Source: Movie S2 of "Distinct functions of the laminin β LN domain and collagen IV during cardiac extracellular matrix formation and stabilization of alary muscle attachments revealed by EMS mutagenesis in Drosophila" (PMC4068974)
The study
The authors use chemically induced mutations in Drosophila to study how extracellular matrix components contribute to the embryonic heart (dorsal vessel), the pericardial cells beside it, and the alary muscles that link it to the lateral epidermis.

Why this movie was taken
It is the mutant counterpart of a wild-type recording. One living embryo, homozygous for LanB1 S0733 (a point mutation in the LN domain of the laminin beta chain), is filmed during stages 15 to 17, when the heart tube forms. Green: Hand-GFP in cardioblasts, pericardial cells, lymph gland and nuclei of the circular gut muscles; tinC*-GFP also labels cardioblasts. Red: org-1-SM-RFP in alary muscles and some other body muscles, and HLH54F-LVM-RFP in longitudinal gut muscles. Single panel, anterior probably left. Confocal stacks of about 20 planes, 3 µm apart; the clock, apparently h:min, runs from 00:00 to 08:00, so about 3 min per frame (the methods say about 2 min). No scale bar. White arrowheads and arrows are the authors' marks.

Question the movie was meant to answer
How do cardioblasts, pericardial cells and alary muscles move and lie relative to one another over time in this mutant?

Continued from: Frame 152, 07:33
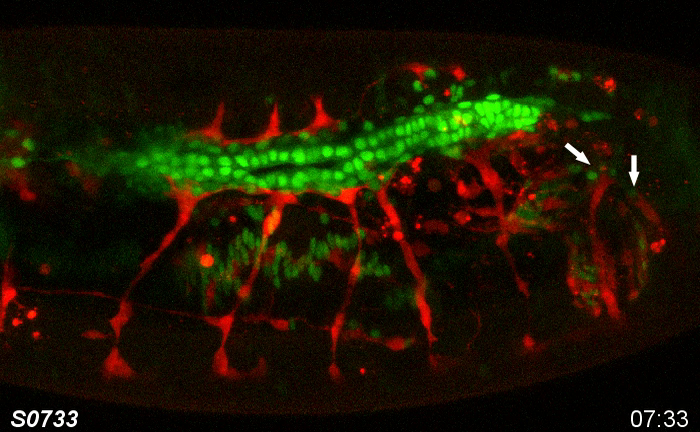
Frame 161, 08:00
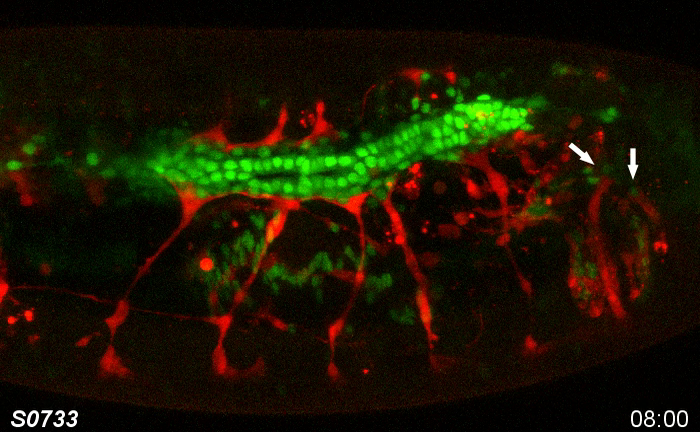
The two cardioblast rows are completing contact at mid-body. The remaining lens flattens into a narrow slit, and bright Hand-GFP now spans it at one point, suggesting that opposite cells meet across it ahead of a purely zipper-like seal. Whether a normal lumen forms cannot be judged here. Cohesion among cardioblasts thus looks far less affected by the LanB1 mutation than their links to neighbouring tissues.

The posterior separation persists. The heart tip draws back slightly, while the two Hand-GFP nuclei behind it end farther away, still with a faint strand toward the heart; they overlap in the last frame, through movement or turning. The dim cells at the arrows remain by the last two muscles, still without visible reattachment.

Across the midline, the most anterior muscle spire fades over several frames, but its faint outline keeps its full length to the end. It is therefore probably leaving the imaged depth rather than releasing and recoiling. Granular RFP bodies gather beside another spire, perhaps debris or a blood cell that has taken it up. The near-side mid-body muscles remain thin, stretched and anchored at both ends.

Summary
The embryonic heart forms when two cardioblast rows advance to the midline while alary muscles anchor the pericardial region to the epidermis; laminin probably helps join these layers. At 00:00 the rows were far apart and the muscles already spanned. A mid-body breach opened between cardioblasts and pericardial cells from 00:12, paused between 01:18 and 01:45, and was largest at 02:24. The cardioblasts stretched into an unbroken bridge, while the pericardial cells formed a sling held on the muscle ends, which thinned at its front from about 02:00. The breach then shrank to a slit by 03:51 and was hard to resolve by 04:36. The near row lagged over muscle-held pericardial cells while the opposite row approached, partly perhaps through embryo rotation. From about 04:00 the posterior heart tip withdrew anteriorly from the last two alary muscles, leaving small, probably pericardial, cells near the muscle ends. By 08:00 the rows were nearly joined, with a narrow slit remaining. Bonds among cardioblasts thus outlasted several links to neighbouring tissues.

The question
The movie answers it partly. Cardioblasts move as continuous rows and nearly meet (02:24, 03:51, 08:00). Pericardial cells follow unevenly: they separate from cardioblasts at mid-body (00:12–02:24), come close again by 03:51, and stay behind near the last two muscles (05:54, 08:00). At the posterior arrowhead they only loosen, hanging lowest at 02:24 and close again by 03:30. Near-side mid-body alary muscles remain anchored at both ends, lengthening and leaning as the heart moves; the last two lose visible contact with the heart. In the study's wild-type recording no such breach opens, the heart tip does not withdraw, and the last mid-body gap closes in about an hour rather than about four, though the view differs. A second LanB1 embryo repeats the posterior detachment. Pericardial identity is inferred, depth and rotation blur contacts, and single embryos cannot prove the mechanism.

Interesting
1. The mid-body breach narrows without visible reattachment. Stretched tissue may relax, or adhesion may re-form. I am confident of the narrowing, not its cause. The double mutant lacking alary muscles shows no comparable breach, so muscle pull may help open it. Laser-cutting the adjacent alary muscle during widening, with labelled membranes and integrin, could separate these.

2. The posterior heart tip moves well anteriorly between about 04:00 and 08:00, while the epidermal feet of the posterior muscles shift much less, and its cardioblasts crowd into a compact cluster. The tip also withdraws in the double mutant without alary muscles, so muscle pull is not needed. Lost anchorage could let the heart recoil, since both mutants lack working muscle links, or the heart could shorten by itself. Cutting the last two muscles in wild type, and tracking cells in three dimensions, would test this.

3. Alary muscle ends spread beneath the heart, and arches link neighbours. This is normal form rather than a mutant effect: wild type shows it too, and a T-shape is described for late embryos [PMC10822924]. The arches might share load between segments, keeping pericardial cells on the muscle side when cardioblasts let go; I am unsure of this. Membrane-labelled single muscles and severing one arch while tracking recoil would test it.

